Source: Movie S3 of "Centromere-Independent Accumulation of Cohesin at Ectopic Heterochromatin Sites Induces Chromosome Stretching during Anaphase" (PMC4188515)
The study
The authors use Drosophila melanogaster larval brain cells with normal or rearranged chromosomes to ask what determines where cohesin, the complex that holds sister chromatids together, sits on chromosomes, and how this relates to chromosome segregation.

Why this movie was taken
Wapl is a factor that releases cohesin from chromatin. This is live imaging of a neuroblast from a wapl C204 mutant (a probable null allele), to examine cohesin when that release pathway is impaired. Green is Rad21-EGFP, a tagged cohesin subunit; red is HisH2AvD-mRFP1, a histone marking DNA/chromatin; overlap looks yellow. Single merged panel, 240 by 240 pixels, 11 frames, with other red-labelled material around the central cell. The brain was mounted intact in culture medium and filmed by spinning disk confocal microscopy. No clock or scale bar is seen in the first and last frames, and the frame interval for this movie is not stated.

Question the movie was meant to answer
Without Wapl, where and when is Rad21-EGFP seen relative to the chromatin as the cell goes through division and afterwards, and is its distribution even or uneven?

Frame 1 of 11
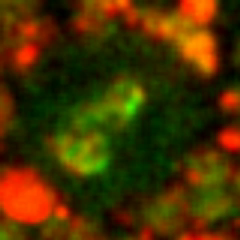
A neuroblast, the large stem cell of the larval brain, fills the centre, ringed by smaller cells and compact, histone-rich bodies that are probably progeny or glial nuclei, some perhaps dying. Its chromosomes carry HisH2AvD-mRFP1, and its cohesin carries Rad21-EGFP, the kleisin subunit that closes the ring around sister chromatids. In other animal cells, Wapl opens cohesin rings during interphase and strips most of them from chromosome arms in early mitosis, while protected cohesin near centromeres holds sisters together until separase cuts Rad21 at anaphase. This wapl mutant tests where cohesin stays, and when it leaves, if that release is impaired.

The cell appears to be in early mitosis, probably prometaphase: its chromatin is gathered into uneven, thread-like masses in mid-cell, with no smooth round nucleus and no two clearly separated sister sets. Rad21 still lies along much of this chromatin, as expected if arm cohesin persists, but unevenly, with concentrated patches at the edges of the two main clumps. These could be pericentromeric heterochromatin, though no centromere marker confirms it. Fainter Rad21 throughout the cytoplasm probably represents an unbound pool. A single merged plane cannot show whether sisters are cohered.

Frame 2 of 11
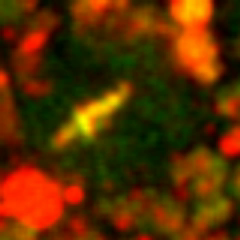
The neuroblast has now drawn its chromosomes together into a metaphase plate. The two loose chromatin clumps have become one narrow bar, seen nearly edge-on, with a short arm projecting from one face. This alignment supports the earlier prometaphase reading. Spindle microtubules, unlabelled here, presumably did the work, pulling on sister kinetochores from opposite poles, probably at right angles to the bar, while cohesion resisted them.

Rad21 stays on the chromatin, overlapping the histone along most of the plate, so much of the chromosomal cohesin has not been removed by this stage, as expected if Wapl-dependent release is impaired. It remains uneven: Rad21 is strongest where the projecting arm meets the plate and along that arm, and weaker at one end of the bar. The rich site could be pericentromeric heterochromatin or a chromosome arm still carrying cohesin. The stronger overlap need not mean new loading, because compaction and a change in focal plane would also concentrate both signals.

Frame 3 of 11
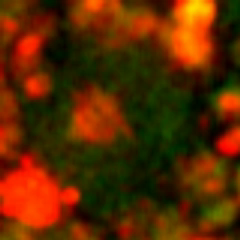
The neuroblast has probably entered anaphase, and most chromosomal cohesin has gone. The compact plate has become a broader, looser chromatin mass, with faint streaks and a thin tail running across the old plate. That is the expected spindle direction, so these are probably chromosome arms stretching as sisters move toward opposite poles, though two separate sets are not yet resolved.

Rad21 on the chromatin has dropped from about 3.5 times the cytoplasmic level to less than 1.5 times in one frame, while the histone remains clear. A faint residue still overlies much of the chromatin and is strongest at one edge, so removal looks nearly but not quite complete. Spreading or defocus would dim both markers, so the larger Rad21 loss points to real removal. The likely cause is separase, which cuts Rad21 once the anaphase-promoting complex destroys its inhibitor, securin; the cut fragments would then disperse or be degraded. If so, this route still clears cohesin, including most of the uneven, Rad21-rich sites, when Wapl is missing.

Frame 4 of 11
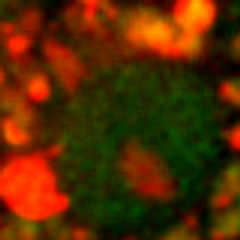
The neuroblast has pulled its sister chromatids apart and is probably in late anaphase or early telophase. One chromatin mass has become two of nearly equal area and similar histone brightness, lying on opposite sides of the old plate. They separated roughly along the line of the earlier tail, supporting the anaphase reading. The set that stays in abundant cytoplasm has moved farther from the old plate than the set near the cell's edge. Both are stretched along that line, perhaps because trailing arms have not yet retracted. No chromatin bridge joins them in this plane, so persistent arm cohesin did not visibly block separation.

Neither set carries Rad21 above the cytoplasmic level, and the residue seen one frame ago is gone. This fits separase having cut the remaining cohesin, with no detectable reloading yet. The placement of one set at the cell's edge and the other in abundant cytoplasm fits an asymmetric division into a small ganglion mother cell and a new neuroblast. Rad21-containing cytoplasm is still largely continuous between them; a shallow dip beside the outer set could be an early furrow, but it is not yet a clear boundary.

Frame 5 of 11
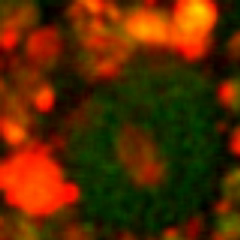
The dividing cell has probably completed most of cytokinesis, and the larger daughter is in telophase. A sharp Rad21-poor gap now bounds its cytoplasm on the side where the sister set lay; one frame ago Rad21-containing cytoplasm ran on toward that set with only a shallow dip. This is what an ingressed cleavage furrow would leave, although membranes are unlabelled and a focal shift could sharpen the gap.

The larger daughter's chromatin remains a single oval body of unchanged area, so nuclear expansion has not visibly begun. Its histone signal is slightly fainter and less even, with one compact patch at the end facing away from the gap. That patch could be pericentromeric heterochromatin, which stays dense as the arms decondense.

Rad21 over this chromatin equals the cytoplasmic level, and the dense histone patch shows no matching enrichment, so cohesin has not visibly reloaded. In other animal cells, cohesin returns to chromatin in telophase, once newly made or uncut Rad21 can load again.

A rounder nucleus now lies beyond the gap, farther out than the sister set was. It is probably that set reforming in the smaller daughter, but neighbouring nuclei have also shifted, so the identification is not certain.

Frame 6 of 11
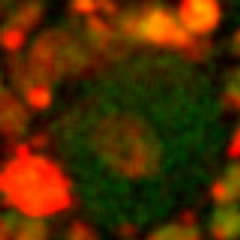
The larger daughter, the renewed neuroblast, is rebuilding an interphase-like nucleus. Its compact oval of chromatin has grown about one and a half times in area into a rounder, fainter, mottled body, and the dense histone patch at one end has given way to a looser curved band. This is the decondensation expected after mitotic exit, as Cdk1 substrates are dephosphorylated, condensin activity falls and the nuclear envelope reforms and imports protein. The envelope is unlabelled, and some dimming could come from focal drift.

Rad21 is now slightly above the cytoplasmic level across this nuclear region, whereas one frame ago it was equal. That may be early nuclear import or the first reloading of cohesin; the merge cannot separate soluble from bound Rad21. No strong Rad21 focus has formed yet.

Across the Rad21-poor gap, a larger nucleus now contains Rad21 at a similar level. It is probably the smaller daughter's nucleus rebuilding in parallel, since it lies where the sister set went, but surrounding nuclei have also changed and a neighbour moving into focus cannot be excluded.

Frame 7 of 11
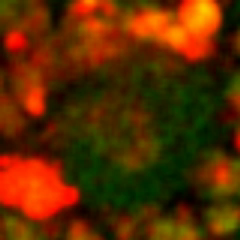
The renewed neuroblast's nucleus is still swelling as it returns to interphase, with its chromatin spreading through a larger volume. The histone-containing area has grown by roughly half again in one frame, and the curved band has broken up into patches, densest at the end that held the compact patch. The nucleus still stands out from the cytoplasm by its histone. Continued nuclear import and loss of mitotic compaction would produce this, although surrounding nuclei have also changed shape and position, so focal drift may exaggerate the fading.

Rad21 now mixes with histone across much of this area, slightly more at the denser end, while the surrounding cytoplasm shows Rad21 with little histone. This is consistent with cohesin entering the nucleus and perhaps starting to reload, but its level remains close to the cytoplasmic one. The unevenness is too weak to call a persistent cohesin-rich site.

The presumed smaller daughter's nucleus is no longer distinct across the gap. Drift out of the focal plane would remove either a daughter nucleus or a neighbour, so this frame does not decide which it was.

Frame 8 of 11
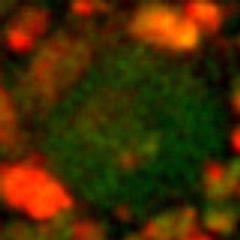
The renewed neuroblast is settling into interphase, with its chromatin dispersed through a large, roughly round nucleus. Its histone signal has fallen again but is still about two to three times that of the surrounding cytoplasm, so the nuclear territory remains visible. What remains of the denser end has resolved into two small spots: one richer in histone, the other, just beside it, richer in Rad21 but also carrying some histone. The histone spot is probably heterochromatin that stays compact as the arms unfold.

The Rad21-rich spot is the first discrete post-mitotic cohesin site, at about twice the cytoplasmic level. It appears at the end that was slightly enriched one frame ago, so local reloading, perhaps near pericentromeric heterochromatin, is plausible. One frame cannot show that it is stable. The rest of the nucleus shows no comparable accumulation.

An oval nucleus mixing both markers is now clear beside the neuroblast, close to where the sister set went. It is plausibly the ganglion mother cell's, back in focus, but adjacent nuclei have shifted or vanished too, so this is not certain.

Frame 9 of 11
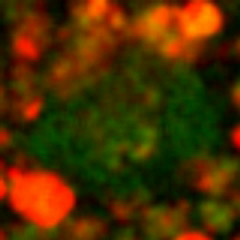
The renewed neuroblast's nucleus now appears to be gathering cohesin unevenly on its decondensing chromatin. The Rad21-rich spot from the last frame has been followed by a small cluster of patches at the same end of the nucleus. One overlaps a histone spot, another lies just beside it with more Rad21 than histone, and a weaker mixed spot sits farther along the same side. The rest of the nuclear area holds only a diffuse mixture of both markers, while the surrounding cytoplasm has Rad21 and almost no histone.

The recurrence at this end makes local reloading more likely than a one-frame fluctuation. Pericentromeric heterochromatin is a plausible site, because it stays compact and, in other cells, is rich in cohesin. Without Wapl, newly loaded rings should also stay bound longer, though this movie has no normal cell for comparison. The patches remain modest, and a focal shift could have revealed some of them.

The oval neighbouring nucleus has lost its clear outline as surrounding nuclei changed too, so it cannot be identified as the ganglion mother cell's.

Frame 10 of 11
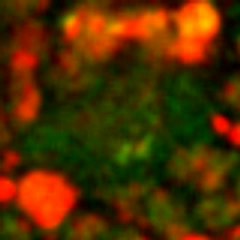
The renewed neuroblast is keeping cohesin at one end of its interphase-like nucleus, now mainly at two neighbouring Rad21-rich sites. The small cluster seen one frame ago has resolved into a pair of short, streak-like patches that stand out more clearly, at more than twice the cytoplasmic level. Each patch lies on or beside a small histone spot, and these two spots are the densest chromatin in this nucleus; one patch simply has more Rad21 for its histone than the other. The weaker mixed spot farther along that side is still there, little changed.

Rad21 enrichment at this end has now recurred over three frames and strengthened each time, which supports stable local accumulation over flicker. Continued loading, with little release when Wapl is absent, would produce this. The overlap with dense histone makes pericentromeric heterochromatin a plausible site, though no marker identifies it, and the differing Rad21-to-histone balance suggests that DNA density alone does not set cohesin level.

Elsewhere the nucleus holds only a diffuse mixture of both markers. Neighbouring nuclei changed again, so a focal shift may have sharpened the pair.

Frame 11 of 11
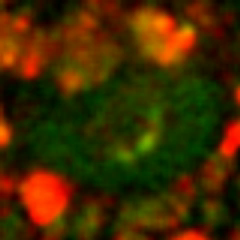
The renewed neuroblast continues to build up cohesin unevenly, and one end of its interphase-like nucleus now carries its clearest Rad21 sites since anaphase. The Rad21-rich pair persists: one patch has become brighter and elongated, at about three times the cytoplasmic level, the other remains weaker, and a faint strand extends from the stronger one along the same side, so together they trace a partial arc. Fresh loading with little release would explain this growth, although a focal shift may contribute, since neighbouring nuclei changed again.

Both patches lie on the densest histone spots of this nucleus, while the strand carries little histone. Clustered pericentromeric heterochromatin is therefore a plausible site, but without a heterochromatin marker it is unproven. In Wapl-depleted mammalian cells, cohesin gathers into thread-like axes (PMC7054000); whether this arc is related cannot be resolved here.

Across the movie, Rad21 stayed unevenly on chromosomes to metaphase, largely left at probable anaphase, then reappeared locally after division. Removal at anaphase therefore seems not to require Wapl. The wild-type neuroblast filmed in the same study also rebuilds a Rad21-rich cap at one end of its nucleus, so the late polar pattern alone cannot be credited to Wapl loss.

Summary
Cohesin holds sister chromatids together until separase cuts Rad21 at anaphase, while Wapl normally opens rings without cutting them. In this wapl mutant neuroblast, Rad21 lay unevenly along chromosomes in probable prometaphase (frame 1) and stayed on nearly the whole metaphase plate (frame 2). It had largely left by probable anaphase onset (frame 3), while histone remained clear. Two chromatin sets without Rad21 enrichment then lay apart (frame 4), with no visible bridge. This fits separase cleavage, although neither separase nor cut Rad21 was imaged. A Rad21-poor gap between the presumed daughters appeared in frame 5, probably marking cytokinesis.

The set in the larger daughter kept its size in frame 5, then expanded into a rounder nucleus (frames 6–8), with Rad21 close to its cytoplasmic level. A local Rad21 site emerged at one end in frame 8, became a cluster in frame 9, then a pair, and was strongest as a partial arc in frame 11. Reloading is the likely cause, with some possible help from focal drift. The smaller daughter's nucleus is probably the one seen across the gap, but it cannot be followed in every frame. Movie S9 shows this same cell with a clock that advances 2:00 per frame, presumably minutes: Rad21 fell within about 2 minutes of the last metaphase frame, and its first new site appeared about 10 minutes later.

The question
The movie answers this largely. Rad21 is on chromatin before anaphase and is uneven there, with concentrated patches in frame 1 and strong and weak stretches along the plate in frame 2. It falls to near cytoplasmic level in frame 3 and shows no enrichment on either set in frame 4. After division it returns unevenly, first weakly in frame 8 and clearly by frames 10–11, at one end of the nucleus rather than across it.

The study's wild-type neuroblast (Movie S1) helps separate what depends on Wapl. At metaphase its Rad21 forms a narrow line covering about half of the chromatin, leaving arms free, whereas here Rad21 covers over 90%. This supports Wapl clearing arm cohesin before anaphase, as other Drosophila work reports (PMC5831647), although these are single cells filmed differently. Loss at anaphase and the later polar cap occur in both, so neither needs Wapl, assuming the allele is null. No marker identifies the sites.

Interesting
1. The post-mitotic Rad21 sites form on the nuclear side that faced away from the sister set in frame 4, and the wild-type cap does the same. Centromeres lead in anaphase, so this could reflect a retained Rabl arrangement and pericentromeric reloading that does not depend on Wapl. Confidence is moderate; adding a centromere marker (CID) and HP1, and imaging in three dimensions, would test it.

2. The strongest Rad21 patch in frame 1 is poor in histone, whereas the sites in frames 10–11 sit on the densest histone spots of the nucleus. Cohesin may return first to compact heterochromatin, while the early patch could be a loosely packed cohesin-rich region, or an offset if the markers were exposed in turn as chromosomes moved. Confidence is low to moderate; simultaneous two-channel imaging, DNA FISH and tagged Nipped-B (the loader) would test it.

3. In frame 11 the nuclear interior outside the arc is no richer in Rad21 than the cytoplasm, and only about 15% richer in frames 8–10, while the wild-type nucleus settles at about 1.4 times its cytoplasm. Fewer free rings may be available in the nucleus because bound ones are not released, or import may be slow. Confidence is low, because the movies differ in optics and stage; matched imaging with an import reporter and photobleaching of nuclear Rad21 would separate these.

